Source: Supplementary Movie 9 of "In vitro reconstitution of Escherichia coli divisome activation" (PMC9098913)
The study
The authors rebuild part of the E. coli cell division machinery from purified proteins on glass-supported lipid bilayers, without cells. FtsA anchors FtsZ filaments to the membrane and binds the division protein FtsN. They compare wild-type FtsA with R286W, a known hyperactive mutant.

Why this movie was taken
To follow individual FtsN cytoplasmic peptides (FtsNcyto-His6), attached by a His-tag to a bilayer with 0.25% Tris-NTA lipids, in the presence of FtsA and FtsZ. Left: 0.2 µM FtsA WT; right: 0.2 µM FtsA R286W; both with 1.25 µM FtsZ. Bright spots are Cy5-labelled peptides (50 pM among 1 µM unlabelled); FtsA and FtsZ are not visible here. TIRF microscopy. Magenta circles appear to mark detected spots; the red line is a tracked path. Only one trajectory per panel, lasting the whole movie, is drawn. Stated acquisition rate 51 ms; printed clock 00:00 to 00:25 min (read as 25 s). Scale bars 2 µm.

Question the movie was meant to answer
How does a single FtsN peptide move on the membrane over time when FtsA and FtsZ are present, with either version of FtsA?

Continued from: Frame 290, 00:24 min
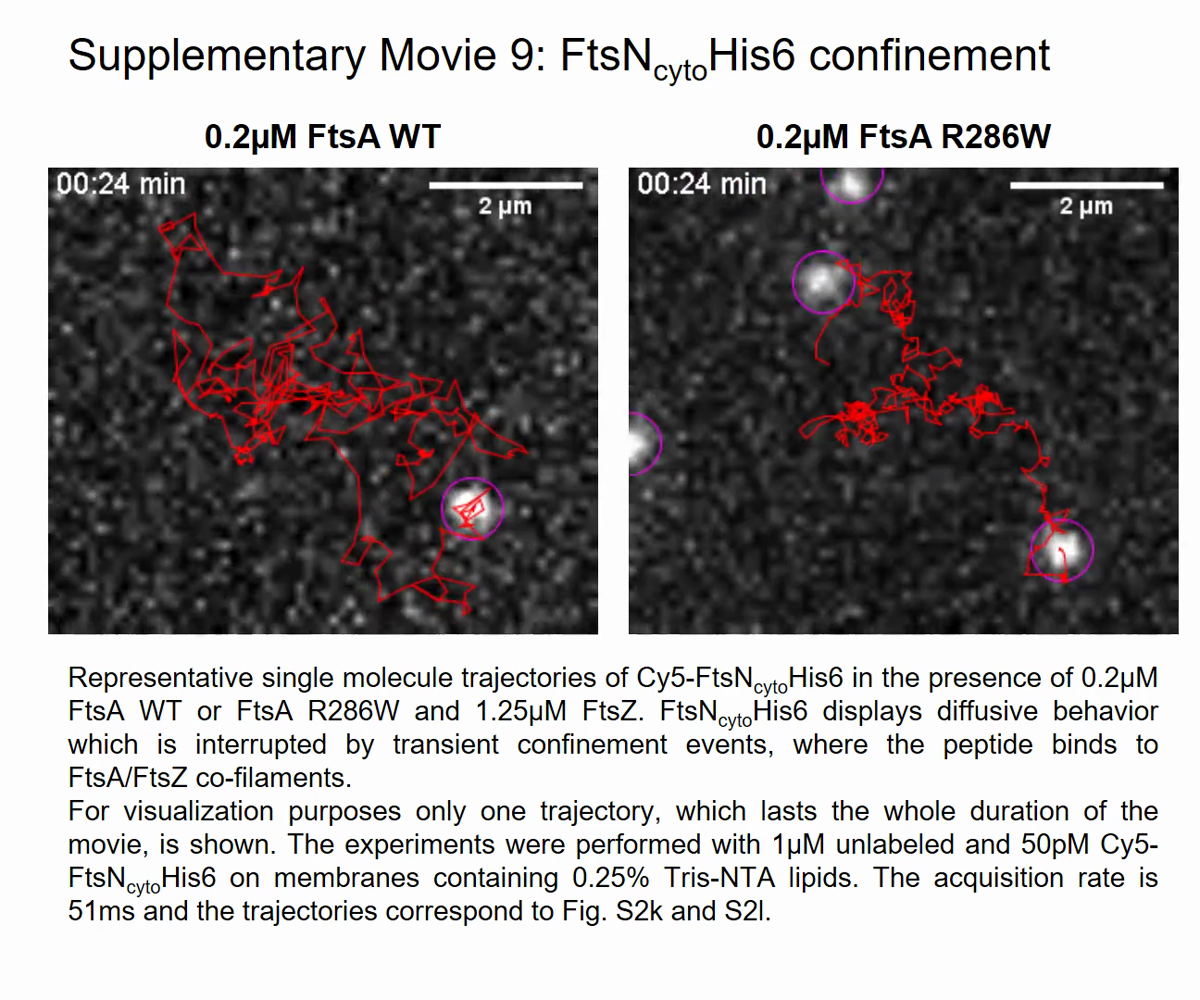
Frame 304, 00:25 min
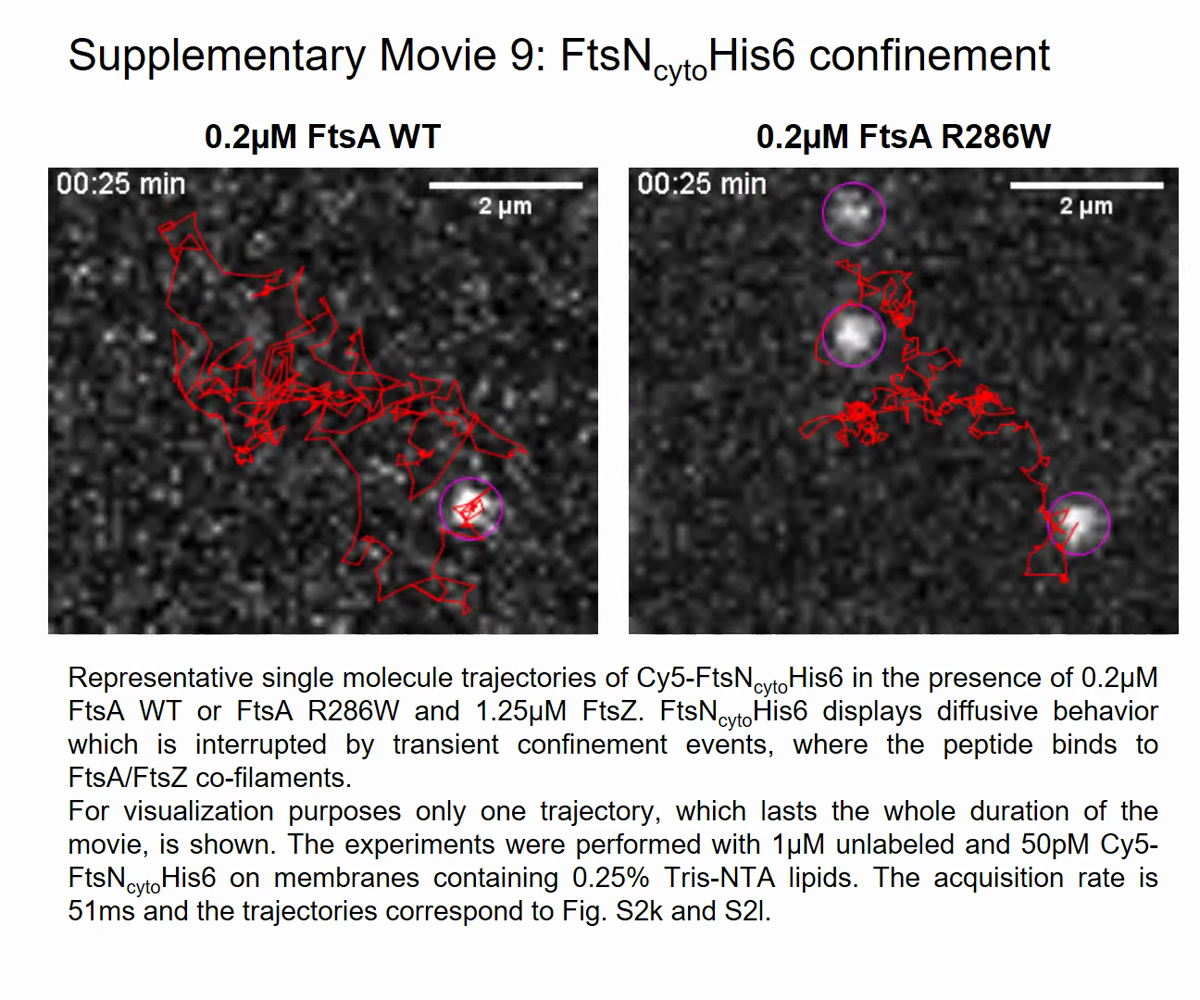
FtsN's tail is still held by wild-type FtsA as the recording ends. The tracked peptide stays within about 0.1 µm for the whole interval, continuing the stop it had just made, so a capture of more than a second is now likely. Its release is not seen, so this hold has only a minimum duration.

With R286W, the tracked peptide likewise stays within about 0.1 µm for about a second, then moves roughly 0.35 µm in the last two frames, a likely capture and release. One neighbour takes a few steps of about half a micrometre or less, then stops within about 0.1 µm for the final three quarters of a second, half a micrometre from where the track began. Its sudden stillness fits capture too, but no peptide had been held at that exact place before. The peptide at the upper edge comes back about 0.5 µm and wobbles, though its identity remains uncertain.

FtsN thus alternates between diffusion and transient confinement, most plainly with wild-type FtsA and, for the tracked R286W peptide, mainly in these last seconds, as expected for weak binding to FtsA–FtsZ co-filaments. These two trajectories cannot rank the versions.

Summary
FtsN's cytoplasmic tail slides on its Tris-NTA lipid anchor and, from other work, binds FtsA, which holds FtsZ filaments on the same bilayer. In this movie, single peptides switch between diffusion and short confinement.

With wild-type FtsA, the tracked peptide pauses within about 0.4 µm for nearly two seconds, holds within 0.1 µm for 1.2 s until about 00:03, and ranges around one patch until about 00:07. It then runs onto new membrane, pauses for almost a second at 00:08, returns by 00:13 with further short stops, and ranges the other way by 00:16. Between 00:17 and 00:19 it is held for over 1.5 s, then leaves. Its signal drops out for one frame at 00:21, probably a Cy5 blink. It is held again from about 00:24 to the end.

With R286W, the tracked peptide moves slowly through a chain of loose patches: two by 00:06, a third around 00:08 to 00:12 and a fourth around 00:14 to 00:18. Only near 00:23 to 00:25 does it stop firmly, twice, for about a second each. Neighbours move independently, so stage drift cannot explain the pattern.

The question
A single FtsN peptide moves in a stop-and-go way, most plainly with wild-type FtsA. About a third of that track (106 of 304 frames) lies in holds within about 0.1 µm of one point, at least three times more than when its steps are shuffled in time. Between holds it diffuses at about 0.45 µm² per second. The 00:17 to 00:19 hold is the clearest one with both start and release seen. With R286W the tracked peptide averages about 0.08 µm² per second, and before its last stops its patches are no tighter than shuffled steps would give.

The movie answers the question partly. It shows the motion clearly, but FtsA and FtsZ are unseen and there is no filament-free control, so binding to co-filaments is the authors' interpretation, which fits. Companion movies support it: at 0.2 µM of either FtsA, FtsN spreads evenly before FtsZ appears and then follows the FtsZ network, whose pattern lasts tens of seconds. One track per condition cannot compare the two FtsA versions. The frames shown skip some acquired ones (the path sometimes gains two segments at once), so durations here follow the clock.

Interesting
The wild-type peptide alternates between long runs and near-standstill, whereas the R286W peptide is slow nearly throughout. Very frequent, brief binding to R286W filaments could average into slow diffusion; a more viscous or crowded bilayer would look the same. In the companion movies FtsN matches the FtsZ pattern more closely with R286W (correlation about 0.9, against 0.7 for wild-type), which favours binding. Confidence is low with one track each; step and dwell distributions from many tracks, with and without FtsA, would test it.

One R286W peptide near the upper edge stays in an area about 0.55 by 0.75 µm for nearly the whole movie while wobbling at the usual R286W pace, although its identity is uncertain after 00:23. Random steps of that size would have spread over micrometres. It may be corralled or repeatedly recaptured by a filament bundle, or sit on a membrane defect; companion movies show some fixed bright FtsN deposits before FtsZ appears. Confidence is high for confinement and low for cause; two-colour imaging with FtsZ, plus an FtsN mutant unable to bind FtsA, would separate them.

Labelled peptides are more numerous with R286W (on average 4.5 detected per frame, edges included, against 1.5). Longer membrane residence is possible, but detachment, bleaching and field choice also matter. Confidence is low; count many fields and measure bulk FtsN recruitment.

